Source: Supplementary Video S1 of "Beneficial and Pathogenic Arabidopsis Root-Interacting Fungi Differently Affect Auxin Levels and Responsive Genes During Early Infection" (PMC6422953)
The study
The authors put beneficial or pathogenic fungi on roots of Arabidopsis thaliana seedlings and follow auxin-responsive reporter expression in the first day of contact, alongside measurements of plant hormones.

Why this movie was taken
It is the control without fungal spores, for comparison with four fungus-treated roots. A 12-day-old seedling carrying DR5::EGFP-DR5v2::tdTomato had its root tip treated with 2 µl sterile water with 0.01% Tween-20, was held in 2% low-melting agarose and was kept in nutrient medium. Red is tdTomato driven by the auxin-responsive DR5v2 promoter; it reports auxin response, not auxin itself. The EGFP reporter is not shown. Single panel, light sheet fluorescence microscopy (20x objective, 561 nm laser), one image stack every 30 min. The printed clock appears to be hours:minutes, from 0:30 to 17:00. No scale bar is visible in the frames supplied.

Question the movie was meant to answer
Without any fungus, does the auxin reporter signal in the root change over these hours, and if so where and when?

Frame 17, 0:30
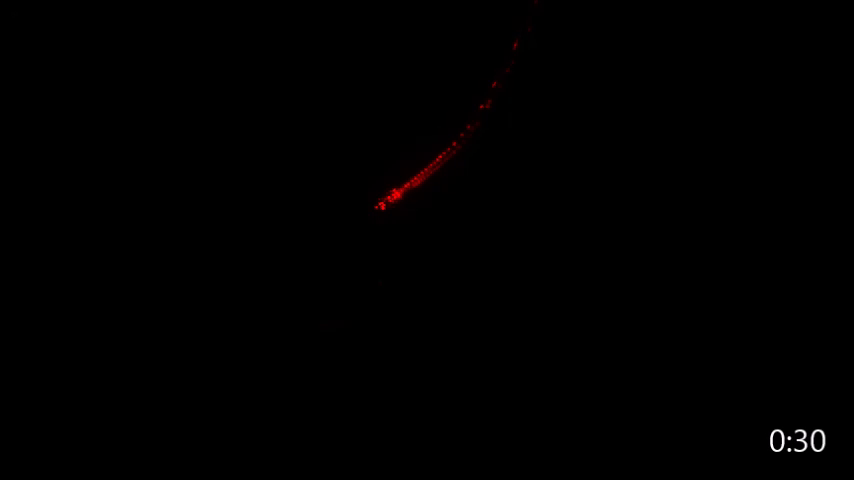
The growing root tip keeps its stem cell niche and cell files patterned through auxin. In Arabidopsis, auxin made locally and delivered from the shoot through the stele is routed by PIN carriers into a maximum around the quiescent centre and columella, then partly returned shootward through the lateral root cap and epidermis. Inside cells, auxin triggers degradation of Aux/IAA repressors, freeing ARF transcription factors to activate DR5v2. tdTomato therefore reports that response with a delay for synthesis and maturation, and a long-lived protein can outlast the response. This mock-treated root tests whether the pattern drifts with growth, mounting and imaging alone.

At 0:30 the root already has a normal-looking response pattern. tdTomato is strongest at the apex, in a small terminal group, probably root cap cells, and a larger cluster just behind it, probably around the columella and stem cell niche. Since 0:00 the apex has advanced by nearly twice the distance between these two groups and carried the pattern with it, so the root is moving quickly from the start. Behind them, narrow files of discrete spots, probably nuclei, run shootward, likely in the stele and perhaps its xylem-associated cells; one file is brighter, though depth could contribute. The spots are tightly packed near the tip, as expected of short meristematic cells, then become sparse and dim farther back, consistent with cells lengthening as they leave the meristem. Unlabelled tissue is invisible, so these identities remain provisional.

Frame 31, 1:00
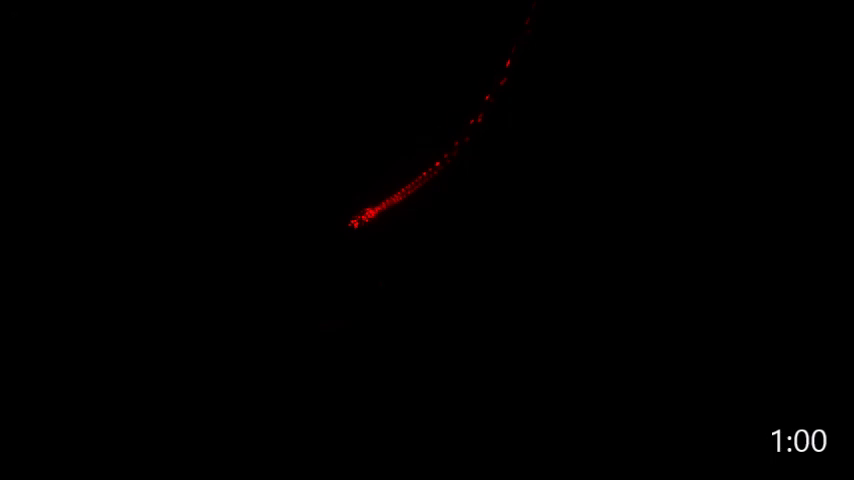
The root is growing while its auxin-response pattern stays the same. The tip has advanced along its axis and tdTomato-positive nuclei behind it have spread apart: the sparse part of the files stretched by roughly a sixth in half an hour, while the dense meristematic part lengthened much less. This fits the elongation zone, where vacuolar uptake of water and wall loosening extend cells that have left the meristem. Nuclei farther back also moved tipward, though less than the tip, so elongation beyond them or sliding of the root in the agarose probably adds to the advance.

The terminal group and the cluster behind it travel together and remain strongest, consistent with an auxin-response maximum maintained relative to the advancing tip. The brighter file looks slightly more like its neighbours, and some older nuclei look brighter, but one interval cannot separate this from changed depth in the light sheet. So far there is no clear change in reporter response.

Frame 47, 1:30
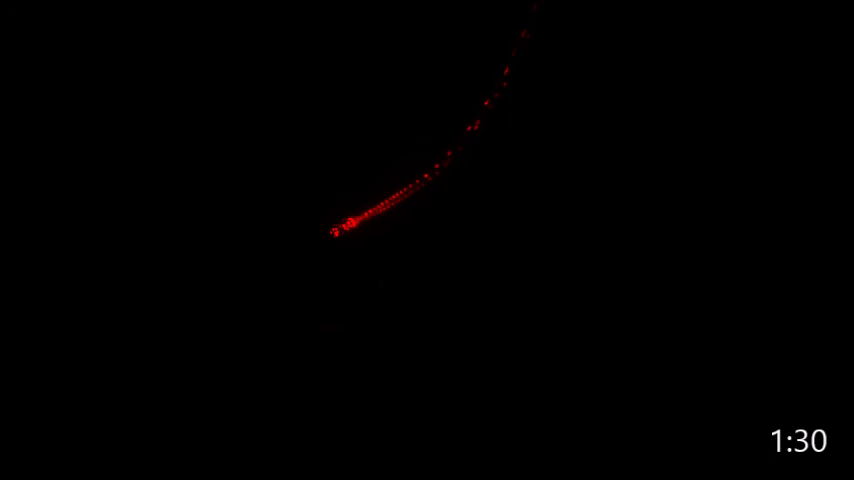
The root keeps growing mainly by elongating cells that have left its meristem, although the tip already advances about a third less than in the preceding half hour. Most of that loss comes from farther back: the older nuclei move tipward less than half as far as before, so sliding or elongation out of sight is fading. The stretch between the apical cluster and those nuclei falls only slightly, so elongation near the tip is still close to its earlier rate.

Three tdTomato-positive nuclei just beyond the dense files moved tipward less the farther back they sat, and the interval from the nearest of them to the paired nuclei farther shootward lengthened by nearly a fifth. The interval from that nearest nucleus to the tip grew only a few percent, and spacing just behind the pair changed little. Expansion is therefore probably fastest just shootward of the meristem.

The terminal group and cluster again advance together as the strongest response sites. One file once more stands out from its neighbour, so its apparent evening-out earlier was not sustained. Older nuclei show no consistent brightening, leaving the auxin-response pattern essentially steady under mock treatment.

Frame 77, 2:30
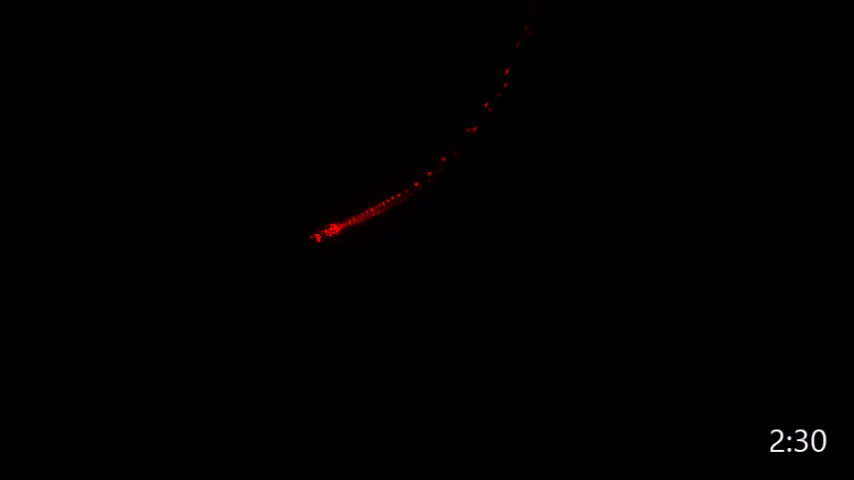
The root keeps growing, but more slowly in the second half of this hour. The tip's later advance was less than half the earlier one. The interval between the nucleus nearest the meristem and the paired nuclei lengthened by about 15%, then hardly at all, while the distance from that nucleus to the tip kept growing by a few percent. Cell elongation therefore probably paused or weakened; agarose resistance, handling stress or normal fluctuation could explain it.

Auxin can inhibit root-cell elongation, but tdTomato does not rise clearly there; reporter delay means a brief response could be missed. The apical group and cluster remain strongest, with the same brighter file behind them.

Nuclei well shootward of the pair stay nearly still, arguing against whole-root sliding in this interval. Some still older nuclei shift slightly shootward, perhaps by moving within long cells, so nuclear spacing is only an approximate measure of elongation.

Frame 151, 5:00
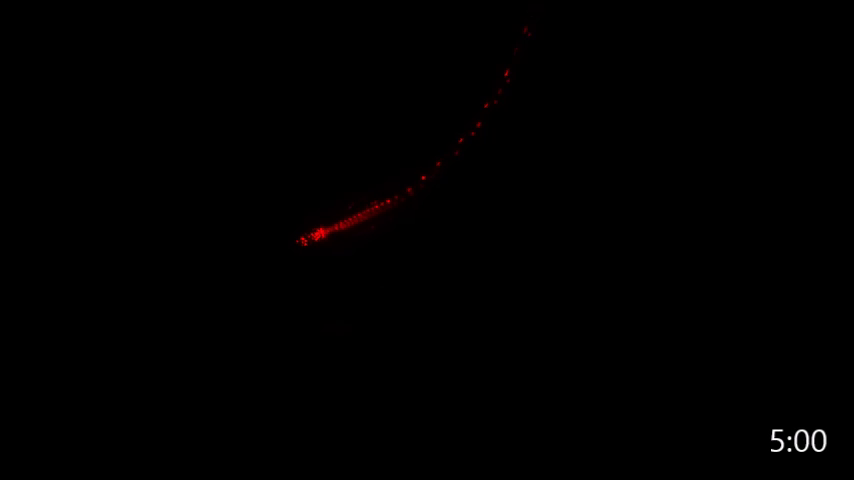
The root is beginning to show auxin response outside its central files while the tip grows more slowly. Faint tdTomato spots first become perceptible at 4:00 on both flanks of the meristem, and by 5:00 they are clearer. The two flanks are about equally bright: one shows a few sharp nuclei, the other a more diffuse glow with one or two spots, probably because it is viewed through more tissue. Their outer position suggests lateral root cap or epidermis, where PIN2 and AUX1 carry auxin shootward in other work. Given reporter delay, the response probably began earlier; a shift in optical depth or stress-related autofluorescence could contribute.

Tip advance after 3:30 is a little over half that of the preceding hour. Epidermal auxin response can restrain elongation, but growth had already slowed before these spots appeared, so visible flank response did not start the slowdown. The central files hold steady and the apical cluster and terminal group dim slightly.

The paired nuclei separate: one shifts tipward, even closing on the next nucleus toward the tip, while its partner barely moves. Nuclear migration is likely, so the earlier stretch measurements using this pair are less reliable.

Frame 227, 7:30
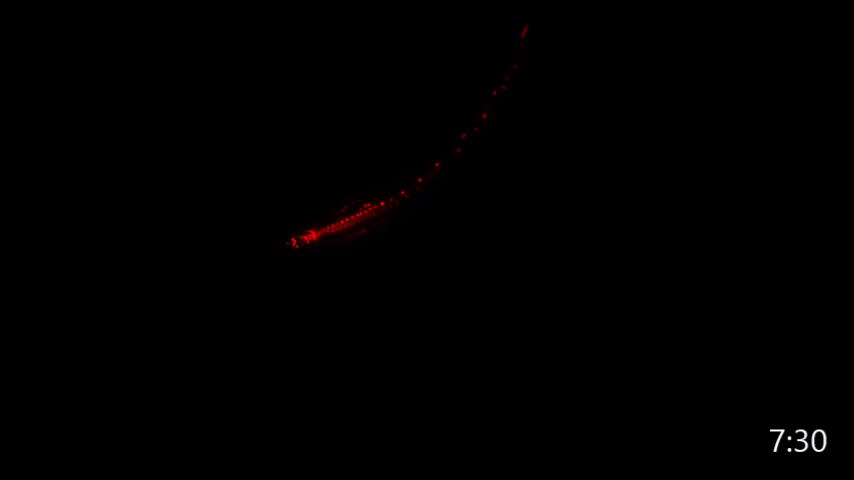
The outer tissues on both sides of the meristem strengthen their auxin response while the root keeps growing slowly. Since 5:00, the brightest flank nuclei have roughly doubled in tdTomato signal on each side. One flank resolves into an arc of discrete nuclei; the other is as bright but more blurred, with a row of spots now emerging from the haze, which suggests greater depth rather than a weaker response. Resolved nuclei make autofluorescence a less likely explanation. Both rows advance with the meristem, as expected for lateral root cap or epidermal cells. Shootward auxin flow could feed them, although delayed reporter accumulation could also contribute. The central files change little and the apical cluster dims by about a tenth, from bleaching, depth or a falling response.

The tip advances at a nearly steady low rate and turns only a few degrees, toward the flank with the sharper arc. It had already turned the same way much more strongly before 2:30, when neither flank showed signal. With the flanks now about equal, unequal auxin response is not needed to explain the bend; a continuing curve or deflection by agarose fits as well.

Several older nuclei shift shootward, one much farther than its neighbours, supporting nuclear migration in long cells. The oldest nuclei also look dimmer, possibly through reporter loss, bleaching or depth.

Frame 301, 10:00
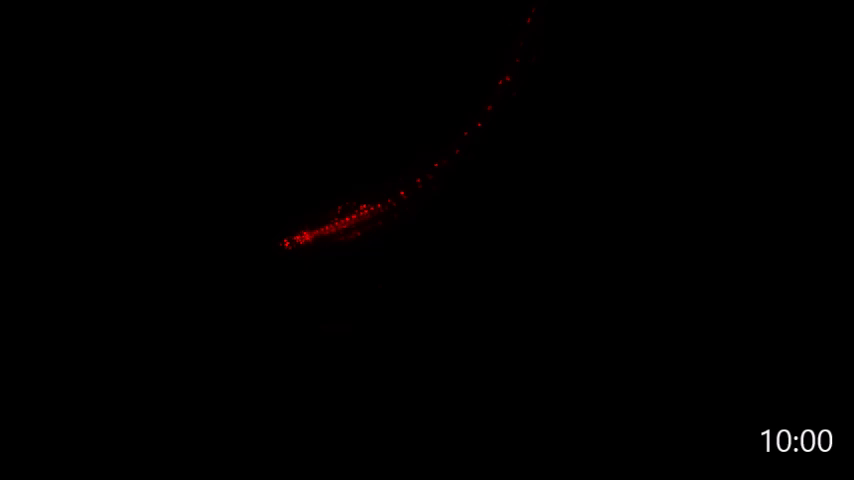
The outer tissues keep building their auxin response on both flanks, and the response begins to spread shootward from there. Flank signal beside the meristem rises by about a fifth on each side, and nuclei on the blurred flank become easier to separate. More striking, weak tdTomato-positive nuclei now appear to either side of the central file just beyond the meristem, where outer signal roughly doubles. This order fits shootward auxin flow through lateral root cap and epidermis, though local response or slow reporter accumulation would look similar. The near-equal rise on both sides argues against a one-sided gravity response. The central files hold steady while the apical cluster dims slightly again.

The tip continues to creep forward, and growth now comes from closer to it. The apical cluster advances about twice as far as the flank nuclei and the end of the dense files, while nuclei just beyond barely move. Cells farther back have therefore probably almost stopped elongating, perhaps restrained by auxin or agarose.

One older nucleus jumps shootward by 8:00 and then stays put, which supports nuclear migration over steady stretching there.

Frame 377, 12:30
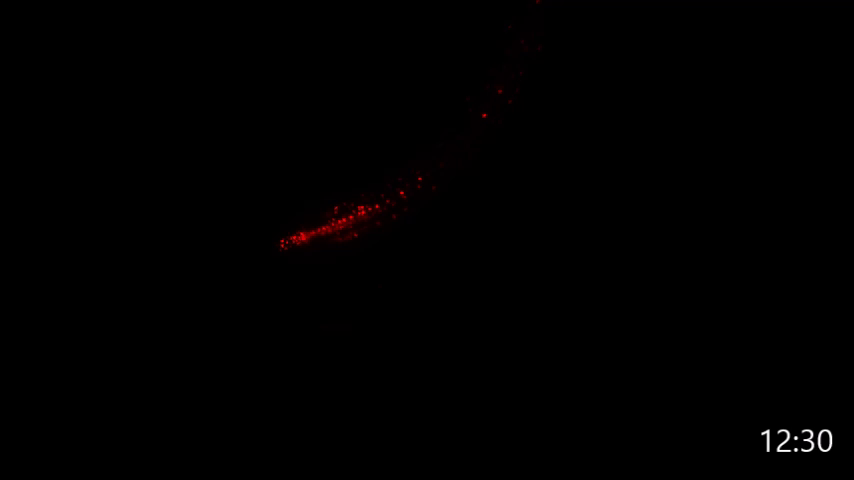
The root now seems to be maturing close behind its nearly stalled tip. Between 10:00 and 11:00, several tdTomato-positive nuclei in the central file beyond the meristem vanish, including ones still bright a frame earlier, while nuclei just tipward hold position and stay bright. Such abrupt, cell-by-cell loss is too fast for ordinary reporter turnover or bleaching. If these are xylem precursors, they may be completing the programmed death that makes hollow vessels, when vacuole rupture destroys the nucleus. Differentiation nearer the tip would fit arrested elongation, but wall thickening is not visible, and a local change in depth could also hide nuclei.

Meanwhile, outer nuclei farther shootward gain weak tdTomato on both sides, making the response broader beside the former elongation zone. This fits continued shootward auxin transport, probably through epidermis. The meristem's flank signal and apical maximum persist. By 12:30, two brighter nuclei occupy the otherwise depleted stretch, the farther one having shifted tipward, probably by nuclear migration.

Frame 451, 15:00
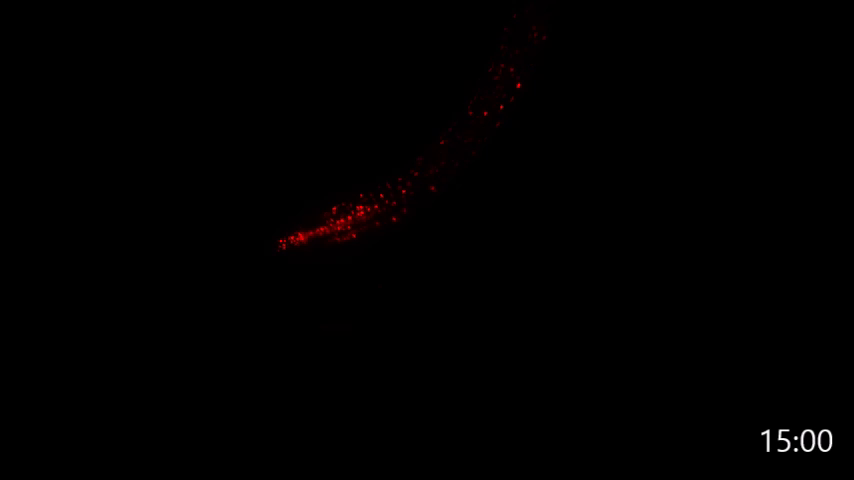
The outer tissues now show auxin response far beyond the meristem, along nearly the whole visible root. Many weak tdTomato-positive nuclei become detectable on both sides, first perceptible across the formerly dark stretch by about 14:00 and clearer by 15:00, while flank nuclei near the meristem strengthen modestly. The apical maximum shows no comparable rise, so a general brightening is unlikely. Shootward auxin transport through the epidermis probably contributes, but signal also rises farther back before that stretch fills in, so local response or shoot-derived auxin could add to it, as could a change in depth.

The tip barely advances and nuclei just behind the meristem hold position, so elongation remains nearly arrested. Known auxin inhibition of elongation fits, but cause is unproven.

Another bright nucleus, probably in a central file, stays put until 14:30 and is gone by 15:00, while nearby nuclei persist. This selective loss tipward of the earlier gap supports advancing xylem cell death, still unconfirmed, over a regional shift in depth.

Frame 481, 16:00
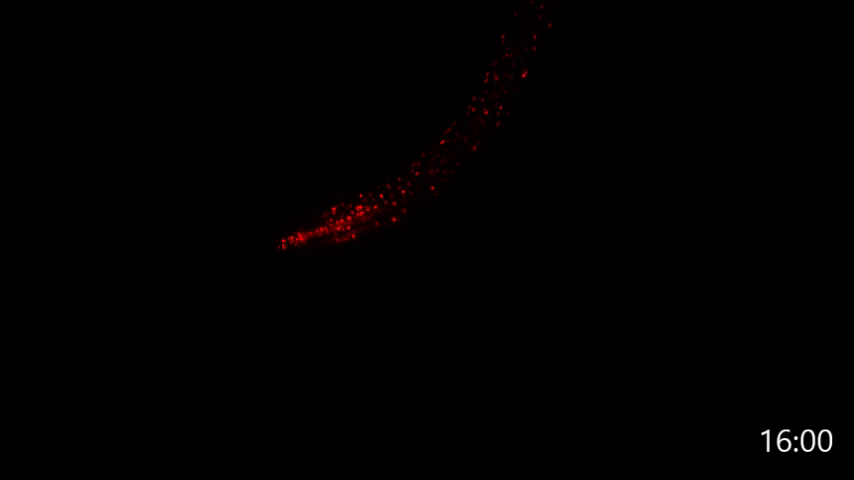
Cells along the whole former elongation zone are now raising their auxin response together. Faint tdTomato-positive nuclei on both sides and across the root's width strengthen in place by 15:30 and again by 16:00. They have nearly closed the dim gap between meristem and older tissue. Most are probably epidermal or cortical, but the combined image cannot separate layers. The steady brightening fits continued reporter synthesis better than nuclear movement. Because polar auxin transport could cross this stretch within about an hour in other work, near-simultaneous brightening does not reveal the auxin's direction or source. Local synthesis, a mounting or imaging stress, or a change in depth remain possible.

The meristem's flank nuclei change far less and the apical maximum does not rise, so the control's change is mainly an expansion of response into non-meristematic tissue. The tip barely advances and its neighbouring nuclei hold position, so elongation remains nearly arrested. One bright older nucleus shifts steadily shootward while nearby ones stay put, again suggesting nuclear migration.

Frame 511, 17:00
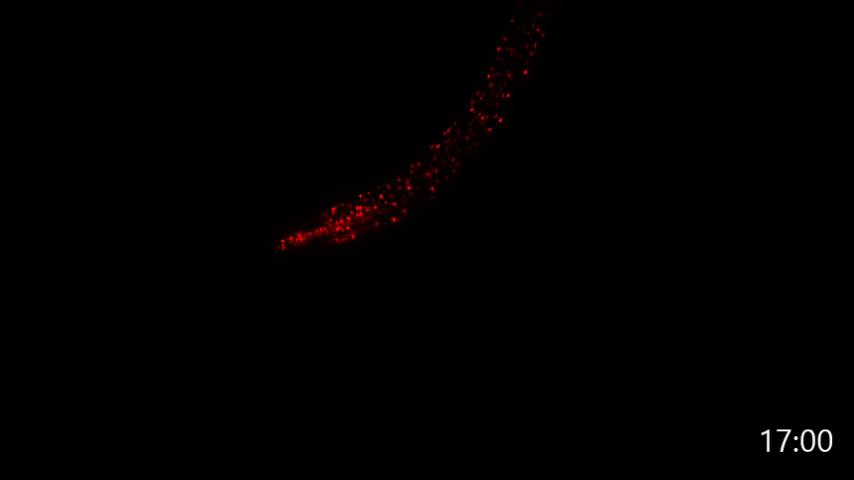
The mock-treated root ends the movie still raising auxin response in tissue behind its meristem while the tip has practically stopped. This last hour brings one of the largest gains: signal rises by about a third across the former elongation zone and by more farther shootward, linking meristem and older tissue in a nearly continuous tdTomato pattern. Meristem-flank nuclei gain much less and the apex does not change, so this is regional reporter accumulation, probably in epidermis or cortex. Cells that have stopped elongating may also be entering differentiation; in other work, auxin reaches the root-hair zone through AUX1 in lateral root cap and epidermis (PMC5897496).

Nuclei are also being repositioned inside cells that no longer elongate. At the shootward end of the meristem, two neighbours approach each other, one moving tipward and the other shootward, while a nucleus across the root stays fixed. Farther back, several shift shootward and another tipward. Opposite movements imply nuclear migration, which in root hair cells is partly actin-driven (PMC13596882).

Without fungus, then, reporter signal does change: both flanks first, from about 4:00, then tissue just beyond the meristem by 10:00, then older tissue, mainly after 12:30. Growth slowing, mounting, illumination or development could underlie this, so fungus-treated roots need comparison against a drifting baseline.

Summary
The root tip keeps an auxin maximum around its columella and stem cell niche, fed in other work by PIN-directed flow through the stele and partly returned through lateral root cap and epidermis. DR5v2::tdTomato reports the resulting ARF-driven transcription, with a delay. Until about 2:00 cells behind the meristem elongated at a nearly steady rate, with response confined to the apex and narrow central files; tip advance nevertheless fell from 1:00, because older tissue stopped moving tipward. Elongation itself then dropped, leaving tip advance at roughly a seventh of its early rate between 2:30 and 7:30 and almost nothing from 12:30. Outer nuclei on both flanks of the meristem, probably lateral root cap or epidermis, became tdTomato-positive from about 4:00, with similar brightness but sharper on one side. By 10:00 weak outer nuclei appeared just beyond the meristem. Several central-file nuclei vanished between 10:00 and 11:00. From 12:30, and most strongly from 14:00 to 17:00, weakly positive nuclei filled the former elongation zone and older root, probably in epidermis or cortex. The apical group and cluster stayed recognisable but dimmed by about a fifth to a third by 10:00, then held.

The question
Yes, the reporter signal changes without fungus, and its visible total more than doubles from 0:30 to 17:00. Compared with 0:30 and 2:30, the frame at 7:30 shows new response on both meristem flanks, first perceptible around 4:00. The frames at 15:00 and 17:00 show it spreading through non-meristematic tissue along nearly the whole visible root, while the apex does not rise. The movie answers where and when the signal changes fairly clearly, but only partly whether auxin response itself changed then: reporter delay, optical depth and unresolved cell layers limit that. It cannot show the cause, and one root cannot show that the drift is typical. In the companion movie with *P. indica*, a similar flank-and-spread sequence is already visible by 2:00 to 3:00 and becomes much stronger, so part of that pattern may be baseline drift; timing and strength are what need replicated, time-matched controls.

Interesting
1. Growth slowed by 2:30, before flank response was visible at 4:00. Growth arrest might alter auxin distribution, or early auxin might act before tdTomato matures. The roots with *P. indica* and both pathogens also slowed within the first hours, which favours a shared mounting or imaging effect, though fungi could add to it. The order is clear, causality is not. Test with a fast sensor such as R2D2 or AuxSen, in softer agarose, with less light, and in *aux1* and *pin2* mutants.

2. Bright central-file nuclei fell to background within one half-hour interval while neighbours persisted, between 10:00 and 11:00 and again by 15:00. This could be xylem cell death advancing toward a stalled tip, since protoxylem nuclei disintegrate as the vacuole ruptures (PMC5665488); confidence is low to moderate, since depth could hide nuclei. Test with a xylem marker, a constitutive nuclear marker and a wall stain in full stacks.

3. Nuclei moved in opposite directions in tissue that had almost stopped elongating, so they probably migrate within cells; confidence is moderate. This might accompany differentiation or stress. Test with membrane and nuclear markers, plus latrunculin B or myosin XI-i mutants.

